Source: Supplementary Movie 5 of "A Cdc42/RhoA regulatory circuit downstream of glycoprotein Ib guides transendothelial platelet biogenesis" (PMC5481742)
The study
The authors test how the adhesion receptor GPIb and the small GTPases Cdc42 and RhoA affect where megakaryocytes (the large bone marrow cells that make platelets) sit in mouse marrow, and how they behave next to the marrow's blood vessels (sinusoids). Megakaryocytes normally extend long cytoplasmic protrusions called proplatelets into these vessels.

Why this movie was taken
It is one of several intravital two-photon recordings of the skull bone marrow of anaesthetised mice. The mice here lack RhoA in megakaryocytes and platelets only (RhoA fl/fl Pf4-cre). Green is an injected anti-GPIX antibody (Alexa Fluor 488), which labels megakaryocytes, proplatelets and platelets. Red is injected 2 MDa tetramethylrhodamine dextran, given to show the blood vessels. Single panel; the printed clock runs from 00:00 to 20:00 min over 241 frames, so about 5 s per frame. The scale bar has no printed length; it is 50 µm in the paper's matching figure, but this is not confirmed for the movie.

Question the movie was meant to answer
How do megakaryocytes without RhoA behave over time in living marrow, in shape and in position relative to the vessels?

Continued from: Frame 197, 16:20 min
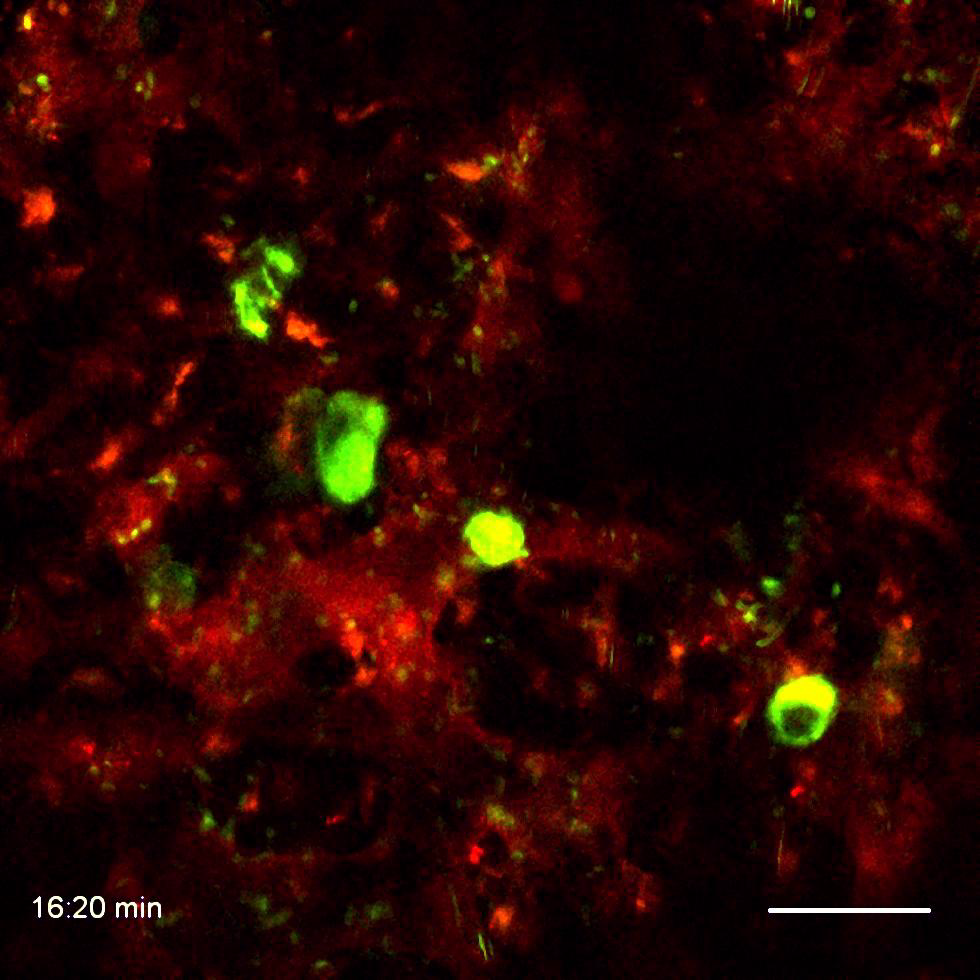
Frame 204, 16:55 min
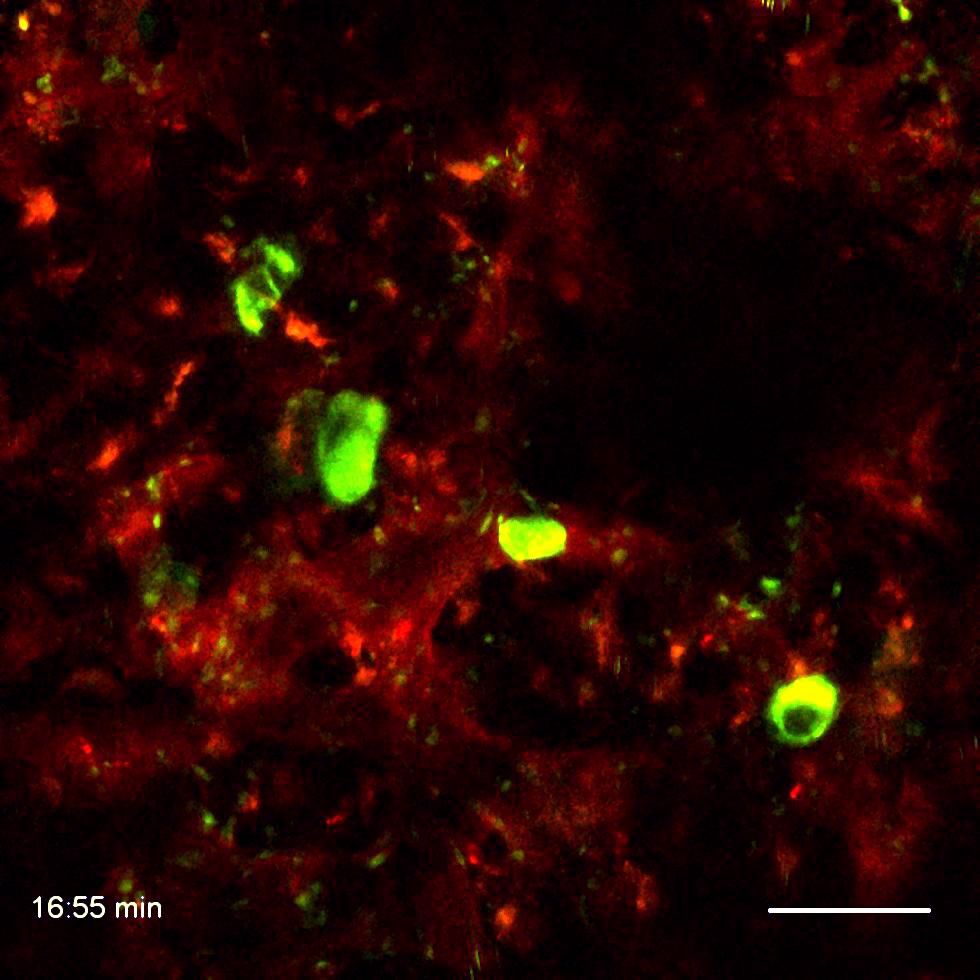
The detached-looking ball is now moulding to the branch as it squeezes through, becoming a bullet-shaped plug. It advances about 12 µm (if the bar is 50 µm) at a fairly steady 0.35 µm per second, lengthening along the vessel to about 21 µm while narrowing to about 14 µm. The early leading point is absorbed into a blunt front by 16:45, so it was probably the ball's own cytoplasm pushed forward rather than a trapped platelet. Pressure from behind and wall friction probably shape the plug. Its surface yields within tens of seconds, but this does not mean that losing RhoA softens it: cultured RhoA-null megakaryocytes were stiffer than normal when drawn into a micropipette, a difference explained by their larger size (PMC3720647).

From 16:40, platelets gather behind it and along its far-wall side, some drawn out lengthwise by 16:55. Blood may be leaking past, so any blockage is probably partial. A sharp rear corner appears by 16:50, perhaps a dragging wall contact or an adherent platelet.

No thread reaches back to the megakaryocyte, now nearly 50 µm away and still outside the sinusoid, further favouring release as one piece.

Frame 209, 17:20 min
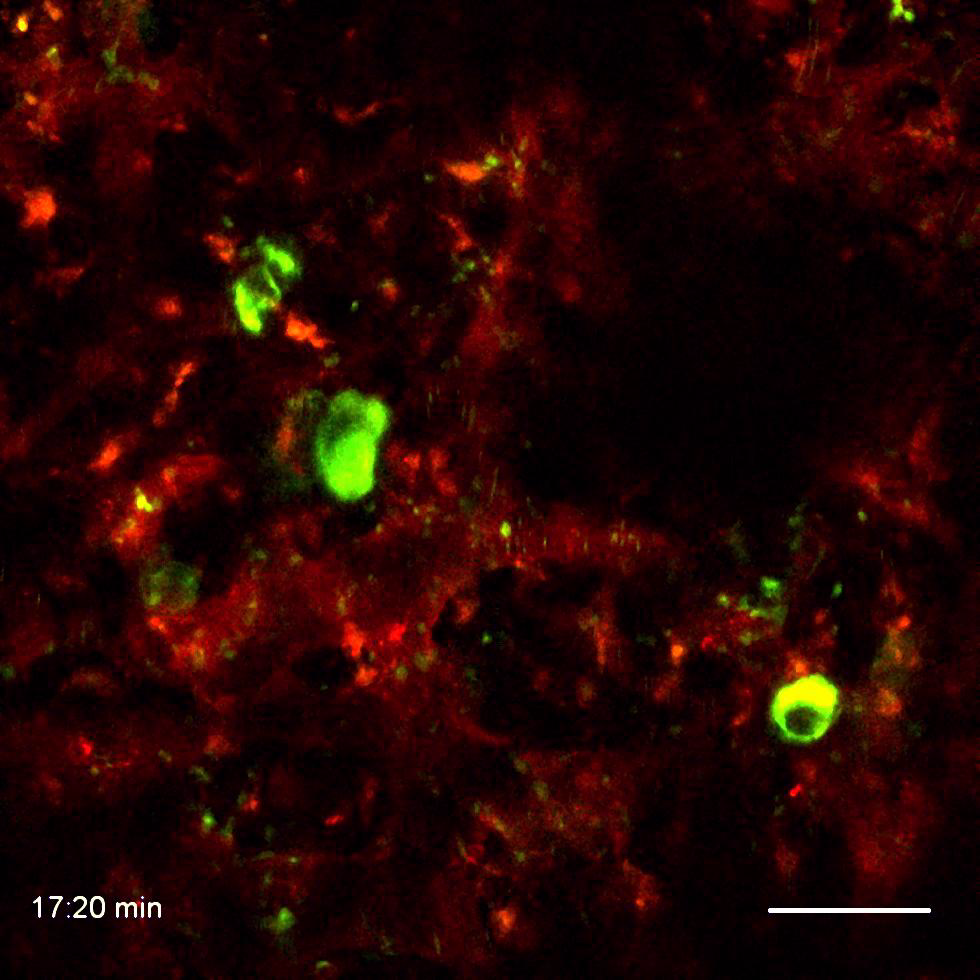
The ball breaks free and is carried out of the imaged part of the branch, completing the release of a large piece of cytoplasm from its parent megakaryocyte. It creeps only 2 to 3 µm by 17:00 (if the bar is 50 µm), then jumps nearly 30 µm by 17:05, an average of about 6 µm per second. The megakaryocyte stays outside the sinusoid with no visible tether, making separation almost certain. By 17:10 the ball is farther along and much dimmer, it lingers faintly at 17:15, and by 17:20 it is gone. It probably left the focal plane as the vessel bends; I see no fragmentation.

A small GPIX-positive body remains where the sharp rear corner had been, as the ball pulls away. It is probably a membrane remnant or adherent platelet marking the last wall contact, whose failure, or a wider lumen, could explain the sudden release.

Several GPIX streaks cross the branch at 17:20, showing that platelets pass through it once the ball has gone. As many appeared at times before the ball entered, so this fits relief of a partial plug but is weak evidence for one. Final platelet formation would have to occur downstream.

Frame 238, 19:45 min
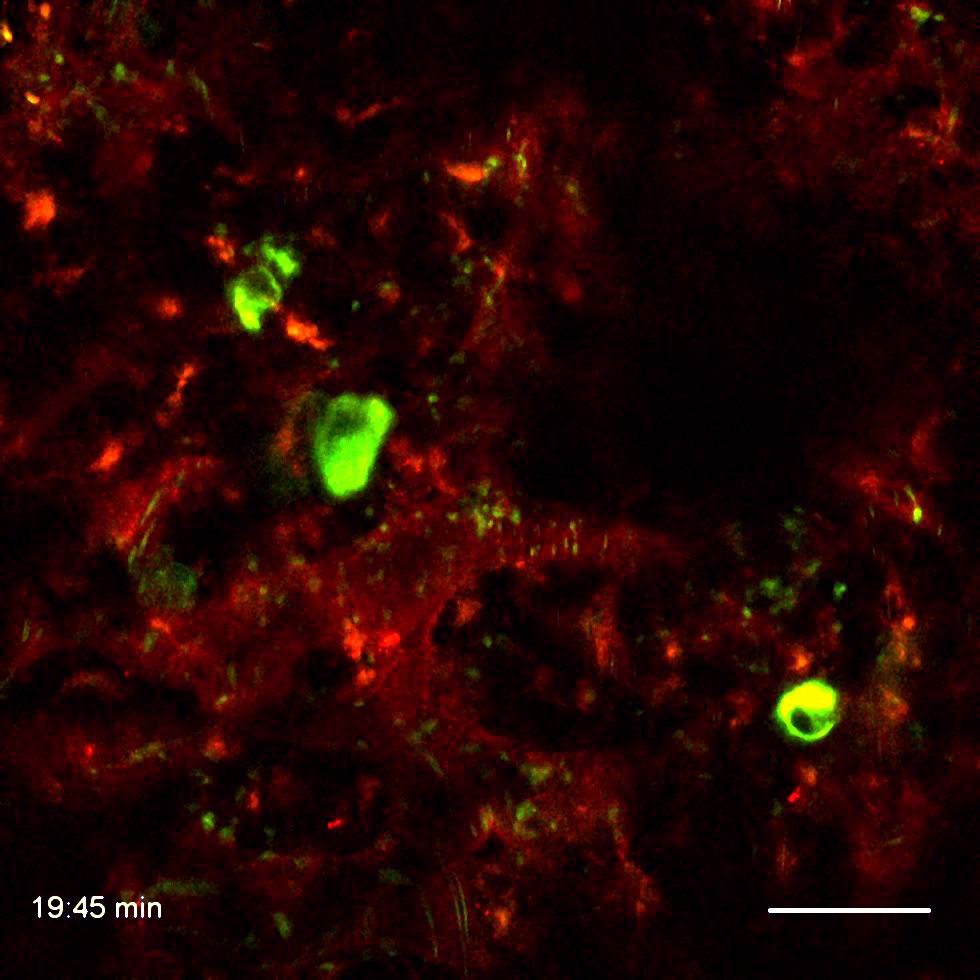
With the large fragment gone, the parent megakaryocyte stays outside the sinusoid and sends out no replacement protrusion in this plane over nearly 2.5 minutes. Its body becomes more wedge-shaped: the notch along one flank straightens, mostly from 18:55, and the vessel-facing end narrows. Cortical tension or redistributed cytoplasm could do this, but neighbouring GPIX-positive cells also change internal detail, so focus may contribute. The large body and its dim interior persist, so this cell probably released only part of its cytoplasm and kept its nucleus.

The branch stays open. Spaced GPIX streaks recur along it, and the small body left at the last wall contact is no longer distinct from about 18:30. The earlier GPIX-positive point, where the ball was first held beside the megakaryocyte, is still at the vessel margin, so material that stays on the wall marked that hold. By 19:45 a loose group of platelets sits at the branch mouth, perhaps slowed or briefly clustered there. In a neighbouring vessel, compact bodies and long streaks keep alternating, so platelets move there without a clear change in flow. The fragment does not reappear, so its fate is unseen. One cell cannot show that RhoA loss caused this behaviour.

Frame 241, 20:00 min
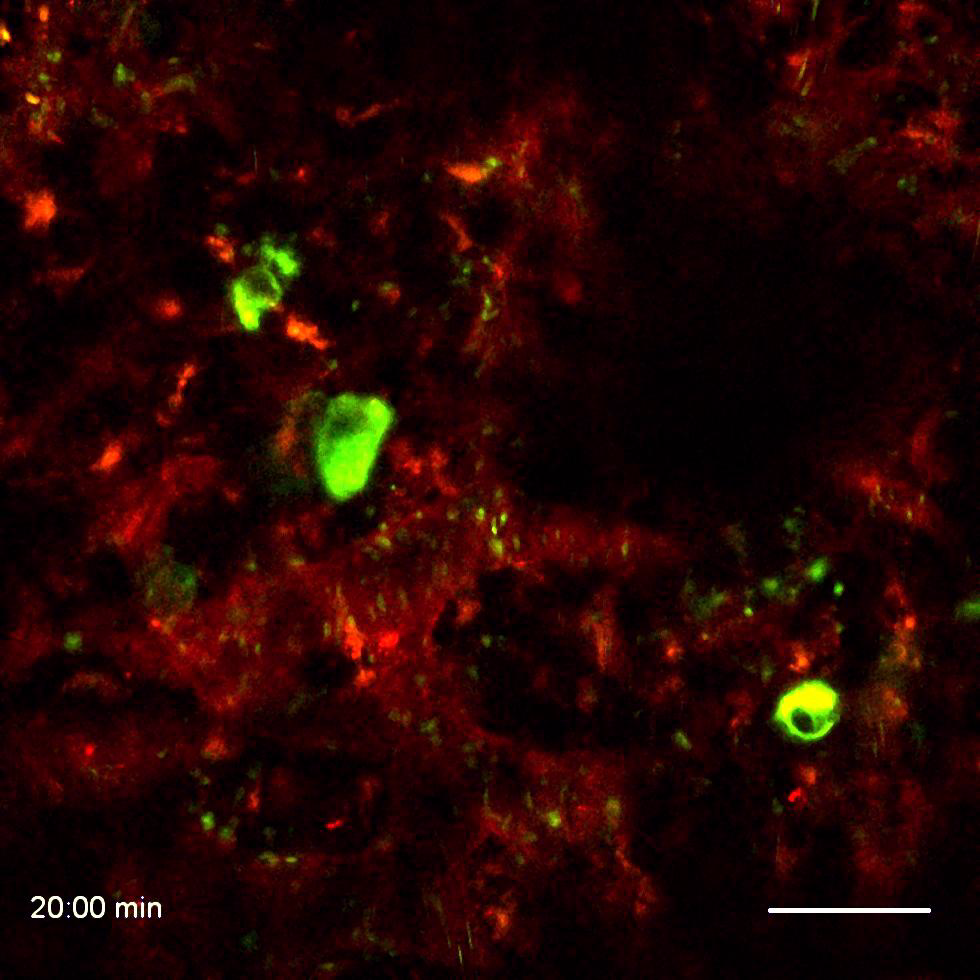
The parent megakaryocyte stays outside the sinusoid with its shape and dim centre essentially unchanged, and it sends out no new protrusion in this plane. Platelets keep redistributing around it. The loose group at the branch mouth has mostly dispersed by 19:50, so it was a passing gathering rather than a stable aggregate, and a few compact platelets occupy the mouth at 19:55. Long GPIX streaks come and go in the neighbouring vessel, as they have throughout, so nothing suggests a new change in flow. The 20:00 image looks identical to 19:55 even for platelets in the lumen, so it is probably a repeat and not a halt in flow.

Over the movie, this RhoA-deficient cell kept its body in place while its intravascular process stretched, recoiled, rounded up and left as one large piece. Large protrusions and large detached pieces are also found in sinusoids of mice with normal platelet counts (PMC6211653), so linking this behaviour to RhoA loss needs control cells.

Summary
Megakaryocytes beside marrow sinusoids push cytoplasm into the blood, where flow helps divide it into platelets. Here a RhoA-deficient megakaryocyte kept its body outside the sinusoid throughout, while a GPIX-positive process about 80 µm long and 6 to 7 µm thick (if the bar is 50 µm) lay in a branch of the vessel at 00:00. The process shortened by 01:00, lengthened briefly by 01:50, then recoiled into a stout club by 03:30. A neck joining it to the cell body became visible by about 04:15, and the process was a compact ball by 06:45, with little loss of section area. The neck faded from about 09:15, its last trace was gone by about 11:15, and the cell body's stump then rounded off by 11:55. The ball lingered beside a fixed GPIX-positive point at the vessel margin, pulled away from it by 14:30, stalled at the fork, and from 15:20 squeezed into the branch where the shaft had first lain. At 17:05 it jumped away, and by 17:20 it had left the imaged plane. The parent cell kept its large body and dim, probably nuclear, interior, and sent out no visible replacement by 20:00. Changing flow drag and cortical tension probably drove the shape changes; neither was measured.

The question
The movie answers partly. It clearly shows one RhoA-deficient megakaryocyte holding its extravascular position (00:00, 10:40, 20:00), while its intravascular process changes from a long shaft (00:00) to a club (03:30) to a ball (16:00), and leaves by 17:20. This looks like release of one large piece of cytoplasm, not entry of the whole cell. The separate rounded megakaryocyte also stays in place. The neck's break is inferred, because it could lie outside the single plane, and focus altered some outlines. In the paper's wild-type movie, one protrusion was drawn out into a fine thread and its bulb-like end was carried off within about 4 minutes, without rounding into a ball. One cell on each side cannot show how typical either is, or whether RhoA loss causes the difference; large protrusions and detached pieces also occur in mice with normal platelet counts (PMC6211653).

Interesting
First, the process stretched and recoiled within seconds (00:10 to 02:25). A deformable shaft responding to flow is my preferred guess, with moderate confidence; residual contraction remains possible. Loss of RhoA need not make it softer, since cultured RhoA-null megakaryocytes resisted micropipette aspiration more than normal cells, because they were larger (PMC3720647). Platelet velocimetry alongside tip tracking, with myosin II or microtubule inhibition, could separate these in mutant and control mice.

Second, the neck disappeared minutes before the ball left, and the ball stayed by a small GPIX-positive point at the vessel margin, which kept its place from about 09:10 to the end. The ball was drawn into a teardrop from that point (12:50 to 13:45), recoiled, then pulled free (14:15 to 14:30). Wall adhesion or a tether there could delay release, and neck breakage may not need RhoA. Confidence is moderate for retention, low for mechanism, because a lodged platelet could also make the point. Fast volumetric imaging with membrane and tubulin reporters, plus endothelial labelling, would test this.

Third, the ball moulded to the branch, nearly filled it, and crept at 0.3 to 0.5 µm per second before jumping at 17:05. Large fragments may briefly plug sinusoids and be pushed out by pressure. Confidence is low: platelet-sized bodies stayed about as numerous ahead of the ball as at other times. Line-scan flow measurements on both sides of the ball would test it, and wider tracking could reveal whether it divides downstream.

